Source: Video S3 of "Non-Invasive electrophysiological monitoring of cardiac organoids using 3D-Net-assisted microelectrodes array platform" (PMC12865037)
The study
The authors grow cardiac organoids (about 2.5-3.0 mm wide, day 20) from human induced pluripotent stem cells and place them on a planar microelectrode array chip under a silicone mesh, the 3D-Net, to record electrical signals and test drugs.

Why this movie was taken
It is part of the test of E-4031, a blocker of the hERG potassium channel, with the 1.5 mm 3D-Net and about 1 ml of medium. Four labelled panels: Baseline (top left), 0.1 µM E-4031 (top right), 1 µM E-4031 (bottom left) and 1 µM E-4031 (L) (bottom right), where L means 20 min after 1 µM treatment. They appear to show the same organoid, but this is not stated. No fluorescent marker is mentioned; it looks like transmitted light. The 4 x 4 dark dots are presumably the chip's electrodes. No clock or scale bar is printed; frame interval and playback speed are not given.

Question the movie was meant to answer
How does the organoid's movement compare between baseline and the E-4031 conditions?

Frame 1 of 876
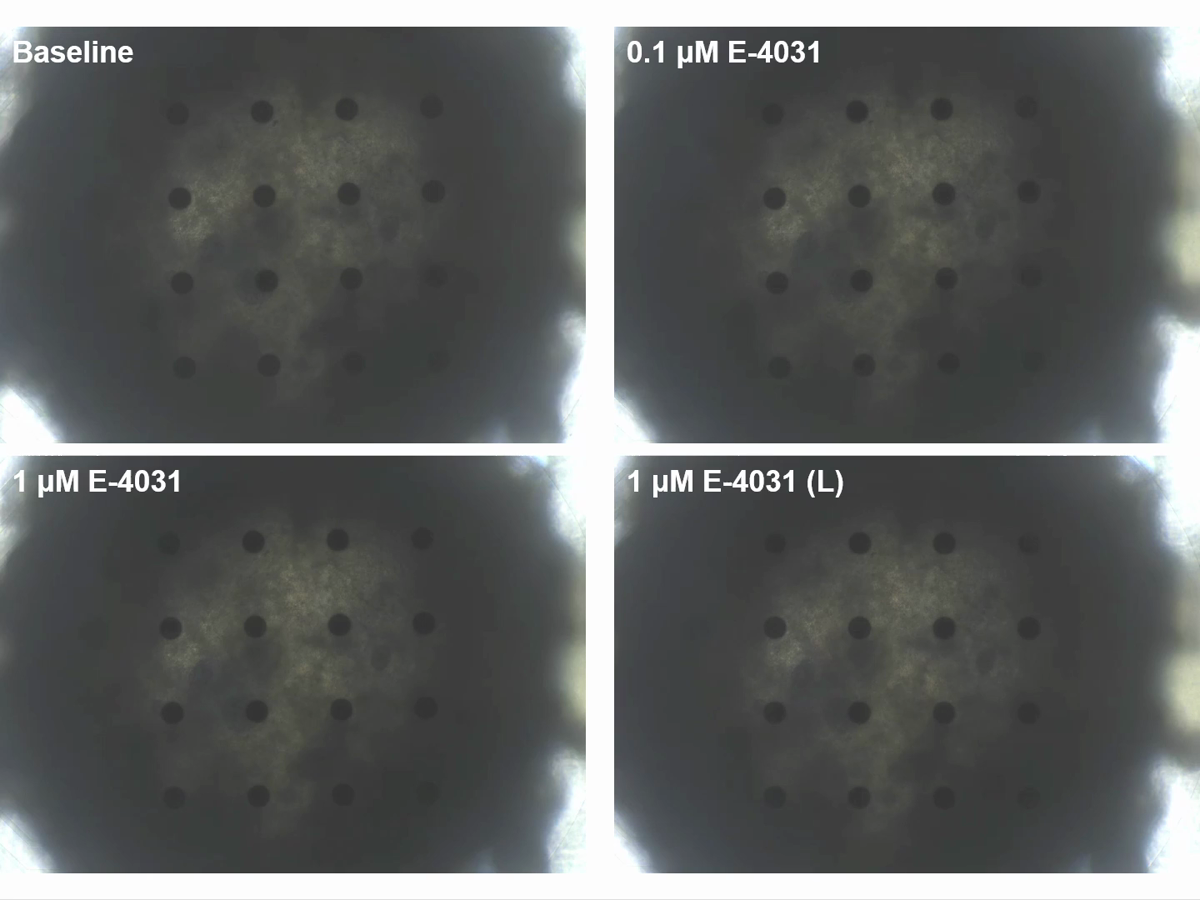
The organoid is a millimetre-scale ball of human iPSC-derived heart tissue resting on an electrode array, dense enough to block most of the light except in a patchy central region, where the tissue is probably thinner or looser. The same mottled pattern recurs over the 4 x 4 electrodes in all four panels, which supports this being one organoid recorded under successive conditions.

In such tissue generally, immature cardiomyocytes depolarise spontaneously and gap junctions spread the action potential from cell to cell. Calcium enters, triggers further release from internal stores, and myosin pulls on actin, so each electrical beat becomes a twitch. hERG channels carry the potassium current IKr, which helps end the action potential and lets the tissue relax and reset. iPSC-derived cardiomyocytes usually have little of the stabilising current IK1, so they lean heavily on IKr. Blocking it with E-4031 should prolong repolarisation, and may slow beating, lengthen each contraction, or provoke early afterdepolarisations and irregular beats. The movie tests only the mechanical outcome.

At this instant the tissue looks intact in every condition, with no obvious loss of structure even at the late 1 µM stage. One still cannot show whether any panel is contracted or relaxed, so rhythm must come from later frames.

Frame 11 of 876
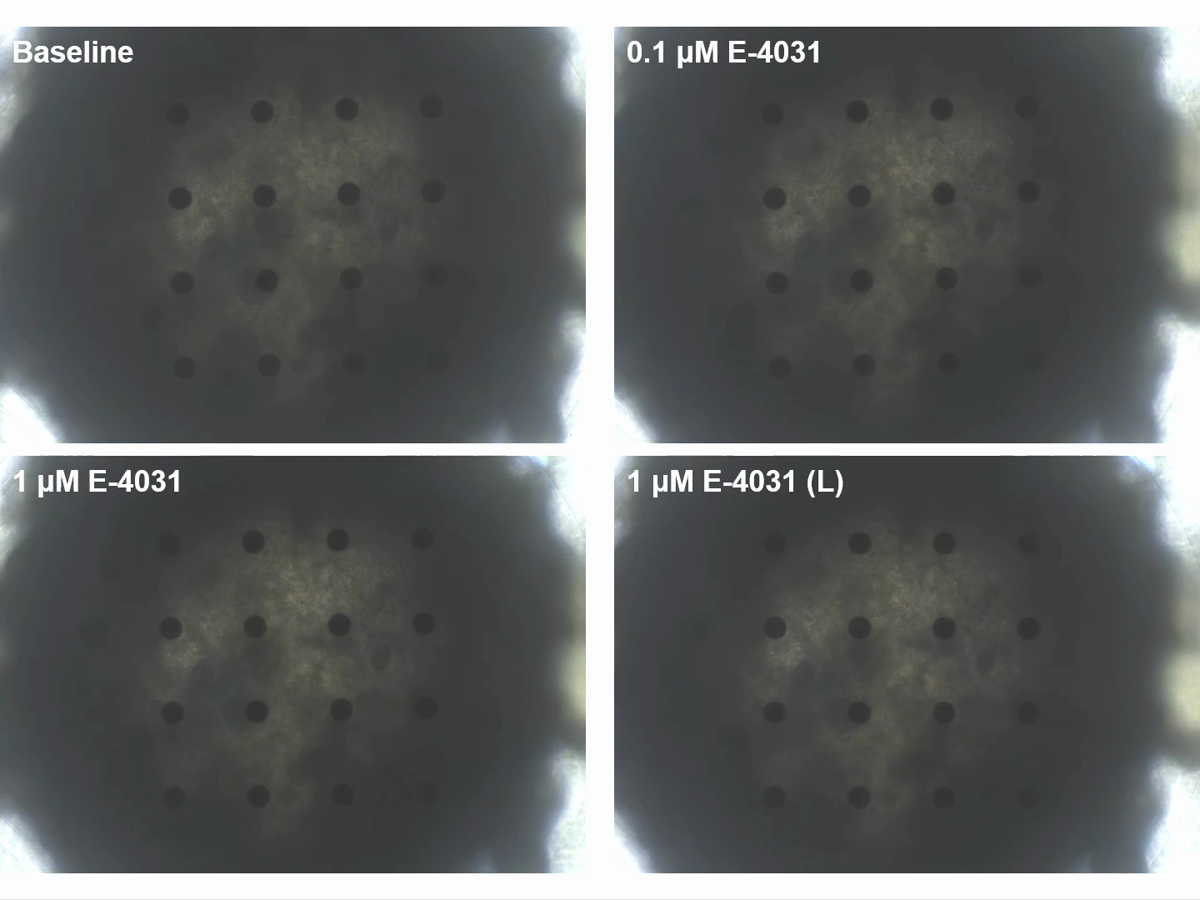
The organoid is beating at baseline and in 0.1 µM E-4031. In both, a twitch has just begun at frame 1, peaks at about frames 5–7 and is mostly over by frame 11. One side of the dense margin draws in by about 4% of the spacing between electrodes and lets the surrounding light through, then springs back, as expected if cardiomyocytes shorten together and then relax as calcium is returned to stores or pumped out of the cells. The tissue over the electrodes moves far less, so the beat is easy to miss there.

Both 1 µM recordings stay still over the same frames. That is not yet a drug effect, because the recordings share no starting phase and these could simply be between beats. What is already clear is that 0.1 µM has not abolished excitation or contraction. The interval between beats needs a second twitch.

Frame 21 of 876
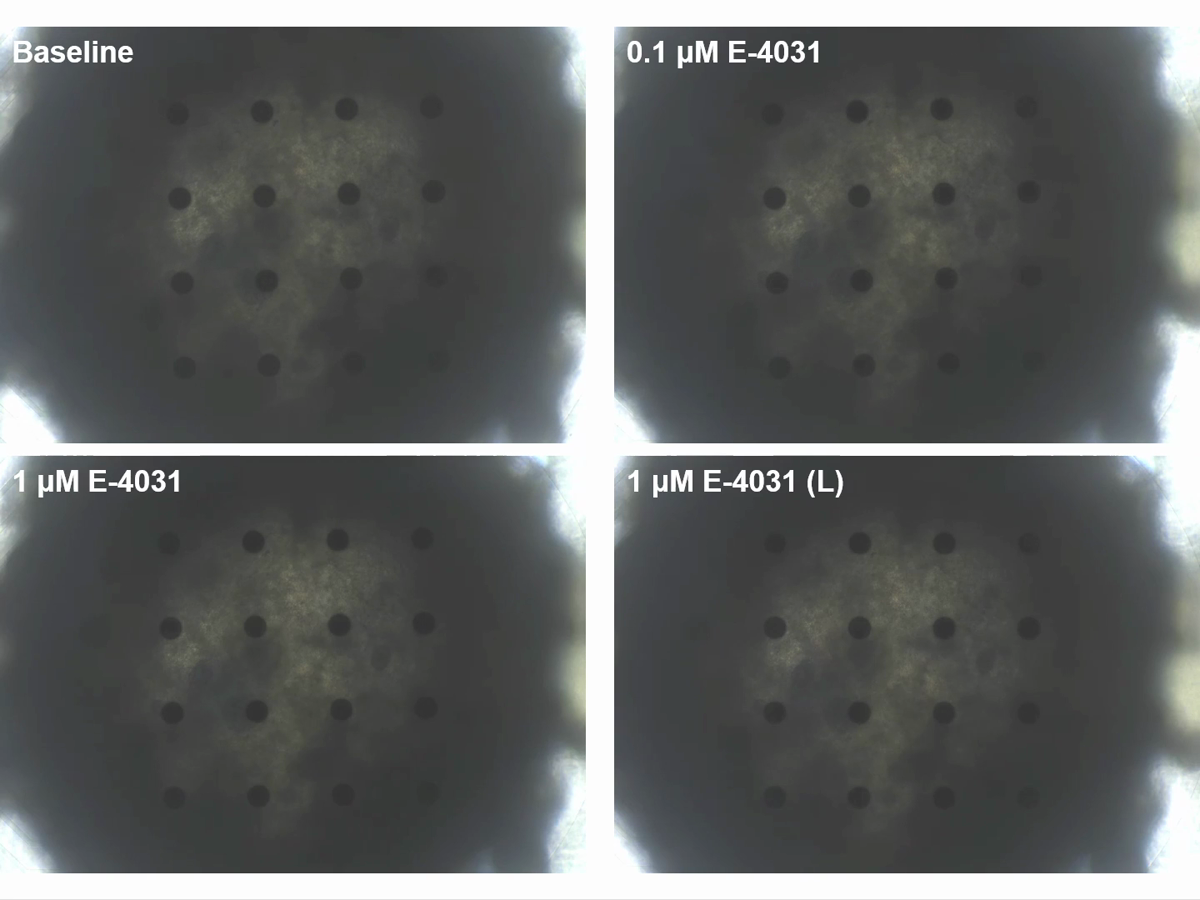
The organoid finishes relaxing and comes to rest at baseline and in 0.1 µM E-4031. The margin that drew in during the twitch is back in place by about frame 13 and stays there to frame 21, so the cells have presumably cleared their calcium and released myosin from actin. The return is smooth in both recordings, with no second shortening on the way down that might suggest an aftercontraction.

The two 1 µM recordings remain still, now for all 21 frames. Every condition is therefore at rest at this moment, but for different reasons as far as the movie shows: two have just completed a beat, and two have not yet produced one. In spontaneously active heart cells this phase is when pacemaker currents carry the membrane back toward threshold, though neither voltage nor calcium is visible here.

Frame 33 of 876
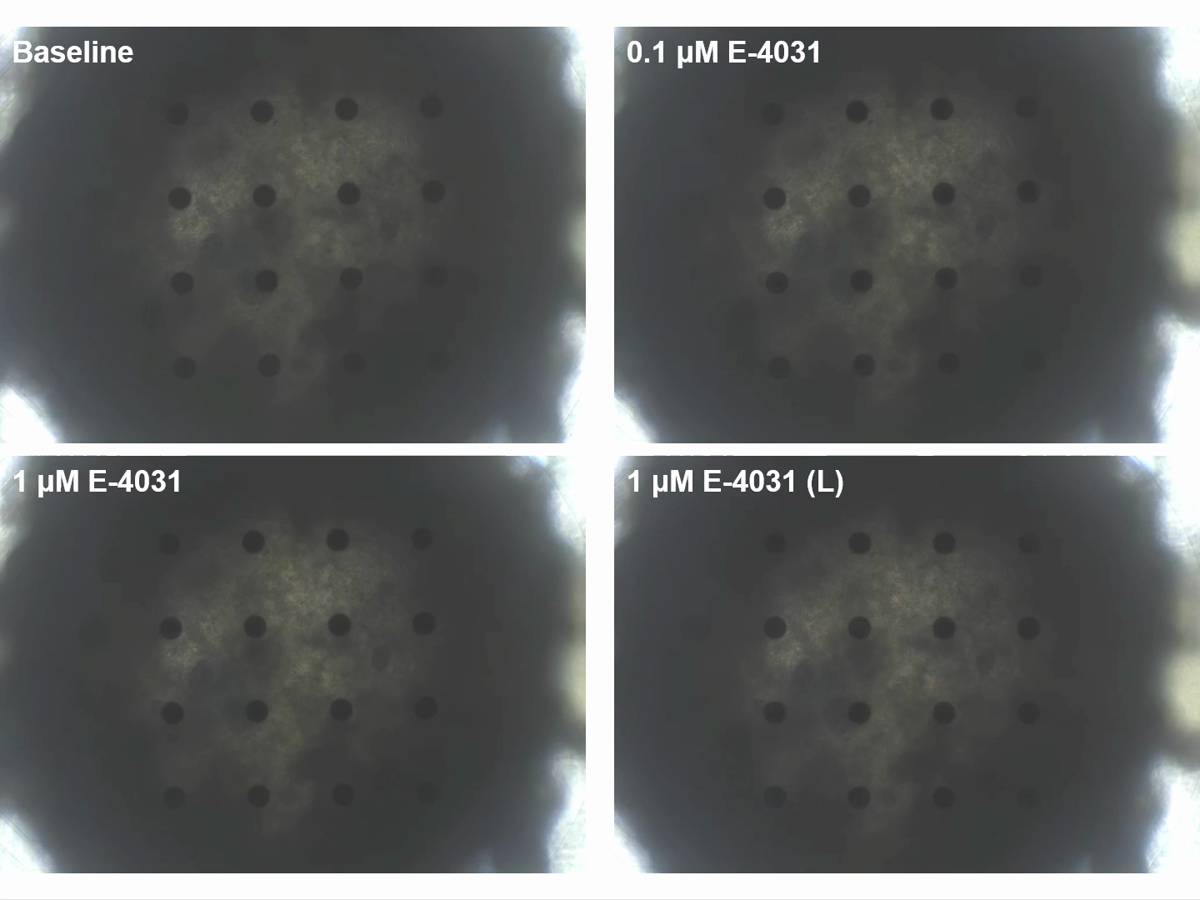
The organoid rests in all four conditions from frame 21 to 33. Its margin and central tissue hold still over the electrodes. At baseline and in 0.1 µM E-4031 this is the diastolic pause after the first twitch, now more than 25 frames past its peak. The pause is already several times longer than the twitch itself, so these cells spend most of each cycle relaxed.

The 1 µM recordings have shown no beat yet. Slower firing, a late starting phase or arrest would all look the same so far. Sustained contraction is another possibility, since tissue held short would also be still, but the preserved outline gives no sign of a strong one. The comparison between doses depends on when each recording next contracts.

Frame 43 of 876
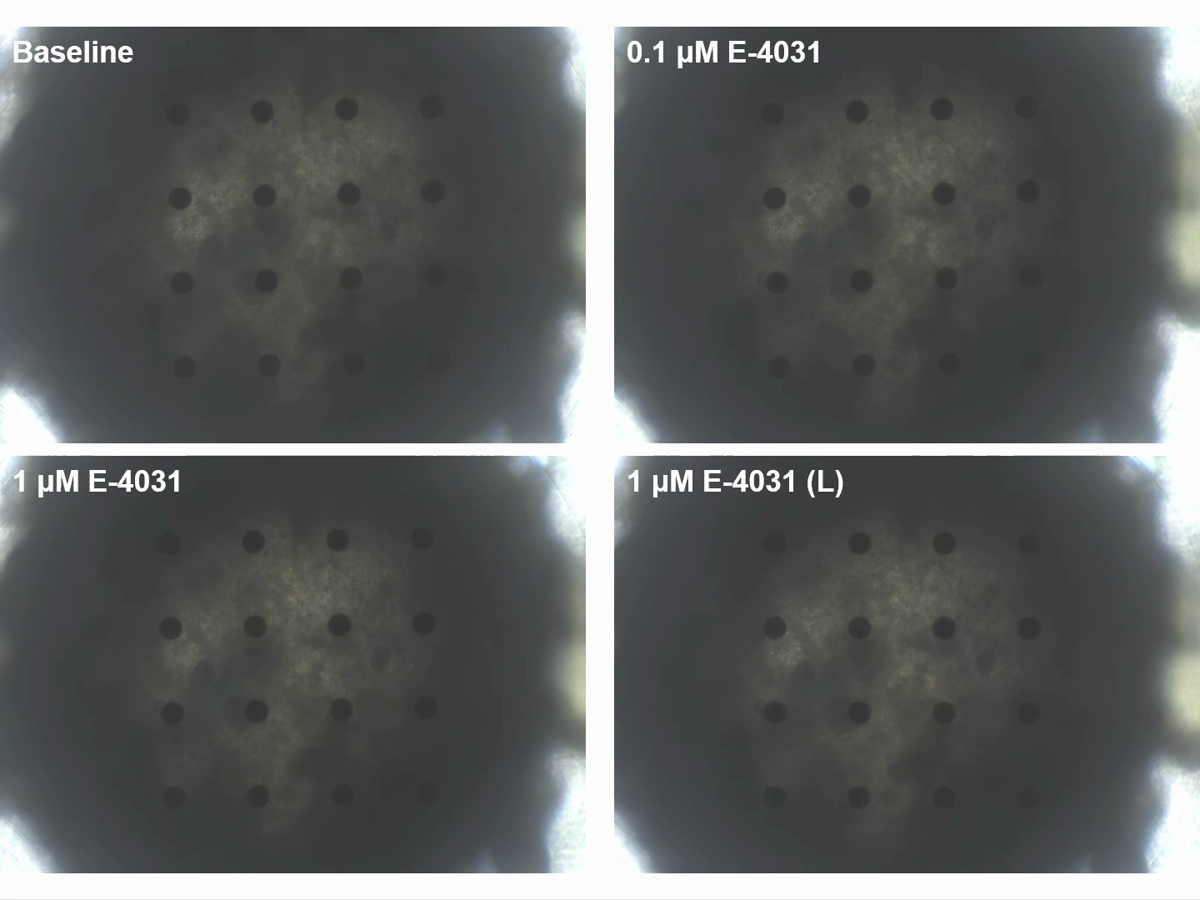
The organoid beats in acute 1 µM E-4031. Its margin starts to draw in at about frame 37 and is at full shortening by frames 41–43, and the thinner central tissue changes slightly in contrast with it, so that change belongs to a real twitch. The cells therefore still fire and couple excitation to contraction at the higher dose. The pull is smaller than at baseline or 0.1 µM, moving the margin by roughly half as far.

The baseline and 0.1 µM recordings are still in their pause, close to 40 frames after their last peak, and the late 1 µM recording has not moved. Weaker shortening could mean that less calcium enters per beat, or that fewer cells take part, but a small difference in focus or in how the mesh holds the tissue could contribute. One beat gives no rate, so slowing by hERG block has to be judged from the gap that follows.

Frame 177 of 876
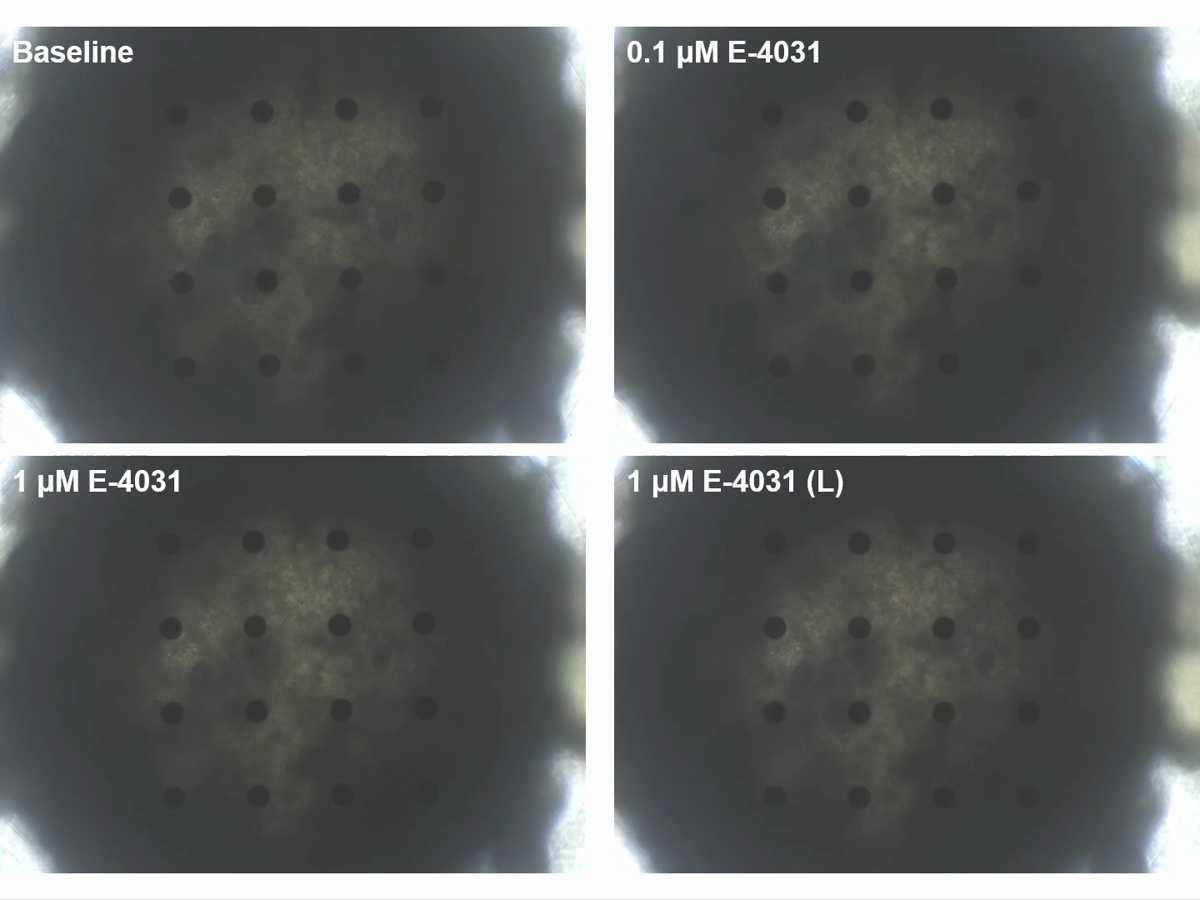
The organoid's rhythm now separates the conditions. At baseline it beats regularly, with peaks near frames 49, 90, 132 and 173, about 41–42 frames apart. In 0.1 µM E-4031 it beats almost as often, near frames 49, 93 and 137, about 44 frames apart, and a further twitch is starting at frame 177. In acute 1 µM it completes the twitch seen at frame 43 by about frame 50 and then stays at rest for more than 125 frames, about three baseline cycles. The late 1 µM recording has not moved at all.

This fits strong hERG block slowing automaticity. With little IK1, these cells rely on IKr to bring the membrane back to a voltage from which sodium and calcium channels recover, so losing it can delay or prevent the next spontaneous action potential. The movie shows only the missing contractions; electrical beats too weak to move the tissue remain possible.

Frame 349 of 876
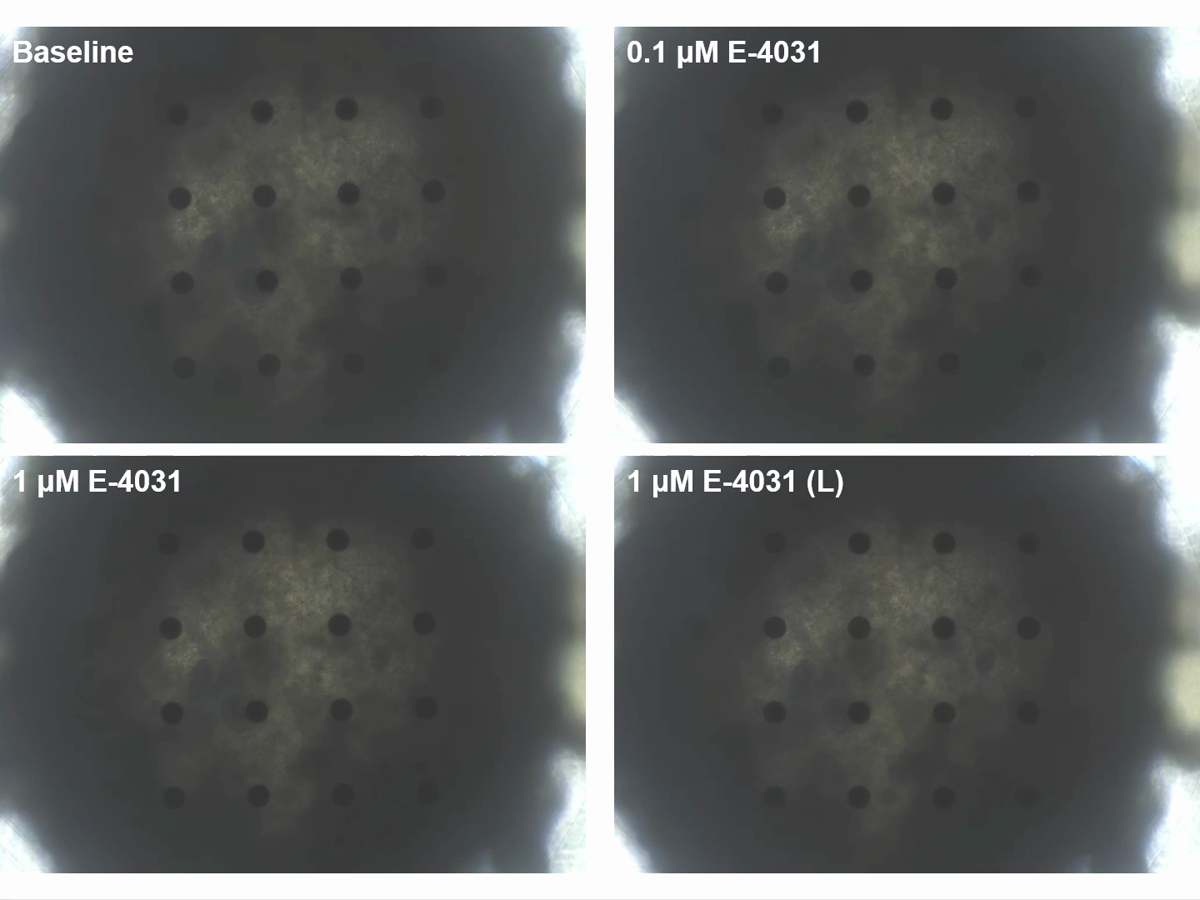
The organoid keeps a steady beat at baseline and in 0.1 µM E-4031 while acute 1 µM leaves it beating rarely. Four more twitches come at baseline between frames 177 and 349, about 41 frames apart. Four come at 0.1 µM, about 43–44 frames apart, with another beginning at frame 349. In acute 1 µM there is one, at about frame 265, some 223 frames after the last. That twitch is brief and recovers fully, so the tissue is slowed rather than locked in contraction. The late recording is still without a beat.

E-4031 inhibits hERG with an IC50 near 8 nM in isolated channel assays [PMC3197640], so 0.1 µM should already remove most IKr wherever it reaches the cells. The near-normal rate there may mean that drug had not fully penetrated the millimetre-thick tissue, or that the pacemaking cells can still repolarise with other currents. The movie cannot separate these.

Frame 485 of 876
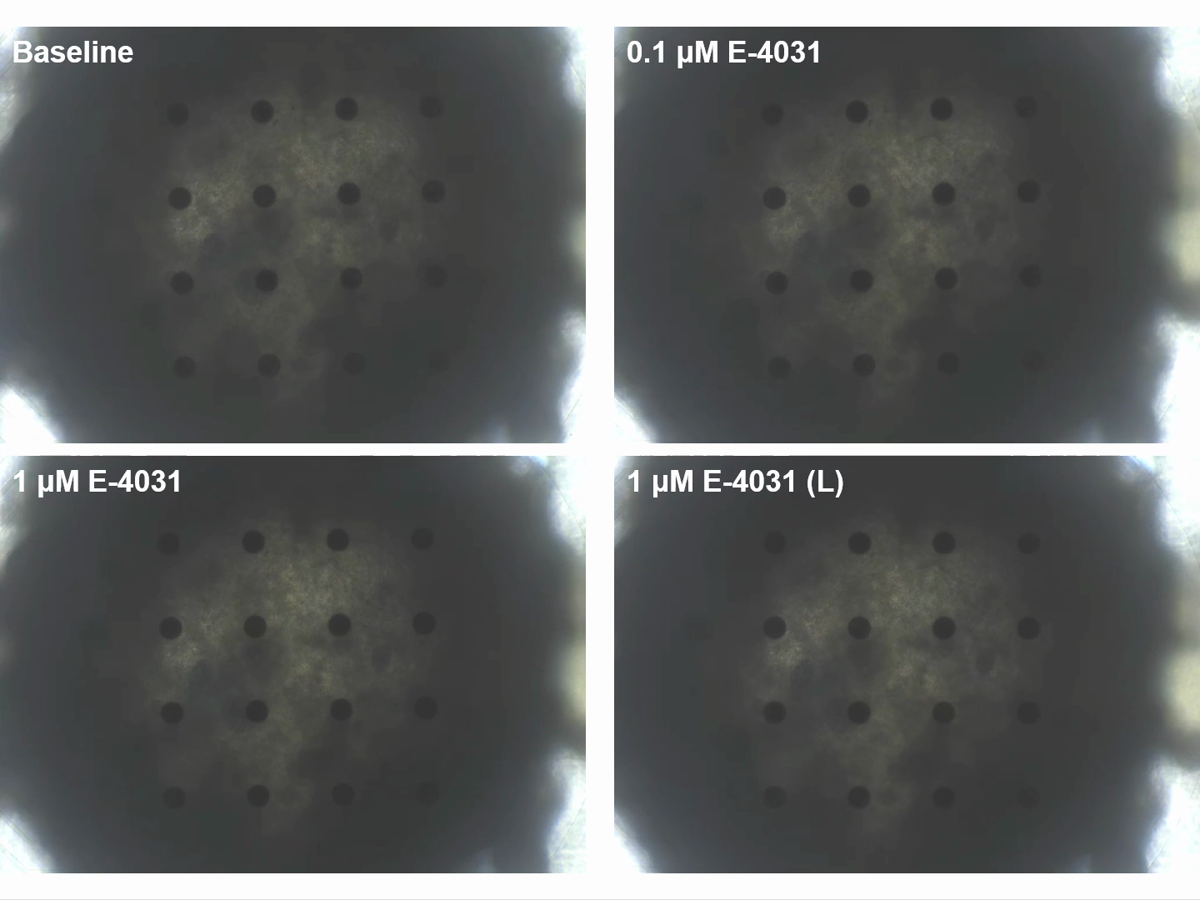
The organoid contracts three more times at baseline, near frames 378, 420 and 461, and four times in 0.1 µM E-4031, near frames 354, 396, 438 and 479. At frame 485 the 0.1 µM tissue is in the last part of its relaxation. Acute 1 µM gives one twitch, at about frame 406. It follows the previous one by about 141 frames, against 223 before, so the slowed rhythm is also irregular. The late 1 µM recording remains motionless.

Irregular beating is a known response to this drug: in engineered human heart tissue E-4031 increased beat-to-beat scatter from about 10 nM [PMC3197640]. Here the intervals lengthen and vary, and each visible event is a single twitch with no extra one riding on it, so nothing suggests aftercontractions. Unstable pacemaking near threshold would explain this better than a fixed slower clock. Conduction that fails on some cycles is an alternative, which only the electrodes could test.

